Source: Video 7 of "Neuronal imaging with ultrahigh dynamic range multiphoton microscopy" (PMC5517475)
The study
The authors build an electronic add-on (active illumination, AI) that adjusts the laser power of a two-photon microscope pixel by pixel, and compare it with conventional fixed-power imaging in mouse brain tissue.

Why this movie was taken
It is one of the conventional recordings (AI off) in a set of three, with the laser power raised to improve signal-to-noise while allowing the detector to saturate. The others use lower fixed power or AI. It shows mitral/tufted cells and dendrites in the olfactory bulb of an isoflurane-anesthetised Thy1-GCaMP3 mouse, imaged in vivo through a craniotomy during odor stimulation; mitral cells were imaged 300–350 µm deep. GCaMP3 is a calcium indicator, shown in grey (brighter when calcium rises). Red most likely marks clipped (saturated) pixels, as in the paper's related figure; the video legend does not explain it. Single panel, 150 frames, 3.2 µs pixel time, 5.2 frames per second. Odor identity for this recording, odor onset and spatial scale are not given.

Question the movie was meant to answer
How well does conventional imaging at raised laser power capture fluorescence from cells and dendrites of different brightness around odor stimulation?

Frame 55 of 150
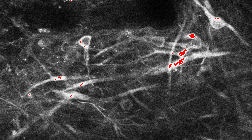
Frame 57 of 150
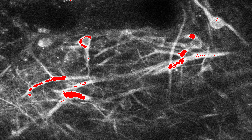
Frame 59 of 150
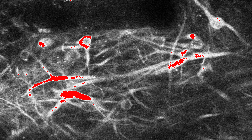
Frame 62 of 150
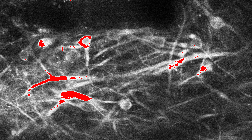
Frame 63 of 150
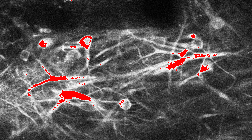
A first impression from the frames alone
A rhythmically bursting cell falls silent before the first visible excitation and resumes after the response. The soma and its process brighten together repeatedly before the response (strong at frame 13, weaker at 22, 26 and 39). They are weak by 43-47, stay near floor through the response, and return from about 111-117. Strong bursts at 124 and 136-141 look at least as large as before. The silence starts about 1 s or more before the upper-right cell lights up near frame 54. Odor-evoked inhibition is the obvious explanation, but the lead means the inhibition would have to come from cells outside this plane, from interneurons driven directly by early input, or the lead is chance timing within an irregular rhythm. Stronger late bursts would fit rebound. The silence lasts longer than any earlier gap between bursts.

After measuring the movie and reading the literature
Odor silences one spontaneously bursting cell for ten seconds
In three of three recordings of the same patch of a mouse's olfactory bulb, one cell that normally flickers on and off stays dark for about nine to ten seconds during the odor response, but its early fading before the response is not consistent enough to count as anticipation.

What is untested comes first. These movies carry no odor-valve time, no trial without odor, no block of inhibition and no cell-type label. The link to odor therefore rests on timing in one cell across three recordings.

The silence is seen in 3 of 3. The upper-left soma and its processes brighten together every 1.5-3 s, then lie at a flat floor during the field's response for 10.4, 9.0 and 10.4 s, and then burst again (the last value assumes 5.2 frames per second, whereas the video 8 legend says 3.2). The floor lies below the lowest pre-odor trough in all three, with or without background subtraction, though by only 3% in raw video 8. Neighbouring landmarks move by 0.3 pixel or less and the dim soma outline remains. With a window fixed by other structures, no single recording is significant (p 0.11-0.13), but together they are unlikely by chance (exact joint p 0.006). My first, hand-chosen window gave 0.0007, which was too generous.

The claimed lead is not consistent. The cell does weaken about ten frames before excitation in the main movie and video 8. In video 6 it fires a full-size burst at frame 46, and excitation follows at 55-57. In all three, frames 47-50 are still 6-8 SD above the later floor. The floor itself is reached close to onset: 50-55, 51-54 and 55-66, depending on criterion, against onsets of 52, 55-57 and 53-54. Early fading is thus 2 of 3, and these same two recordings show this cell running down from the start. I infer irregular bursting plus run-down, but a lead below a second cannot be excluded. Rebound is 1 of 3. The length of silence does not follow the length of excitation, which counts against a simple coupling of the two.

The best explanation is ordinary odor-evoked suppression, most simply through inhibitory circuits driven by other glomeruli; that source is inferred, and loss of drive would look the same. The paper states that neurons show both increases and decreases, and Fig. 5B plots two long-suppressed cells in another field. For this field, its panels mark only three excited cells and give no trace for ours. The supplement adds nothing on it. The nearest known result is a rat mitral cell whose bursting is held off by heptanol and resumes afterwards (PMC4254087). Suppression is most visible by calcium indicator in cells with high ongoing activity (PMC6597857), which fits this cell. New here is only one more example, with the warning that a lead seen in one trial fails in another.

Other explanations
1. Early inhibition beginning 1-2 s before visible excitation (about 6%). For: activity falls below half its pre-odor mean after frames 42 and 40 in main and video 8, with excitation at 52 and 53-54. Against: 1 of 3 disagrees (video 6: burst of 83 at frame 46, as large as its earlier ones; half level crossed at 52, onset 55-57); in 3 of 3, frames 47-50 are 6-8 SD above floor; floor (2-4 SD) is reached at 50-55, 51-54 and 55-66. Video 6 settles 1-6 frames before its excitation, short enough to be a burst decay, but this does not exclude a sub-second lead.
2. Chance long pause in the rhythm (about 5%). For: single-recording p 0.11-0.13; long silences between bursts are known in mitral cells (PMC4254087). Against: joint p 0.006. Only three recordings.
3. Focal shift, drift or display (about 2%). Against: 0.3 px or less, stable outline, present at all three illumination settings. A small axial shift with no lateral sign cannot be fully excluded without a structural label.
4. Contamination by neighbours (about 1%): out-of-focus light rises and would hide, not create, a drop; background subtraction could exaggerate it, so raw values are given. The process crosses responding neurites; the soma trace is the safer one.
5. Run-down or bleaching alone (about 1%): the cell recovers at frames 100-112 in 3 of 3.

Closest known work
Nearest: PMC4254087 (opened; rat, urethane, electrical). A spontaneously bursting mitral cell shows sustained inhibition to heptanol, with burst firing resuming immediately after the end of application. Same: odor silences a bursting cell and bursting returns. Differs: species, method, bursts typically >100 s.
PMC5517475 (source, opened): same preparation, two other cells in another field with long suppression.
PMC6597857 (opened; mouse GCaMP6f): cites reports that about a third of mitral/tufted cells show odor-evoked suppression, and says its detection depends on baseline activity.
PMC13066794 (opened): mouse glomeruli and locust neurons suppressed during odor and active afterwards; here higher activity afterwards is only 1 of 3.
PMC5719977 (opened; Thy1-GCaMP3): adaptation to background odor, a different question.
PMC3610170 (opened): sniff-locked responses under anesthesia.
PMC4219419 (opened): the words searched did not return suppression data.
PMC6367436 (abstract only): lateral inhibition of mitral/tufted cells.
Left as new: only that this particular cell in this published field does it, in 3 of 3 recordings.

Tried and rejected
Consistent lead: present in 2 of 3 only and dependent on criterion. Rebound: soma after/before 76/81, 89/67, 60/65, so 1 of 3. Coupling of silence length to excitation length: order does not match. Bursts as breathing: responding neuropil ripples at about 2.4-2.6 Hz as sampled, near the 2.6 Hz limit and possibly aliased; the cell varies at about 0.25-0.5 Hz. Shift test with a hand-chosen window, joint p 0.0007, replaced by the independent window, 0.006. Suppression maps: this soma and process fall and recover in 3 of 3; other processes at upper right fall but do not recover; not counted as the same effect. First batch script failed on grayscale files, redone in a check.

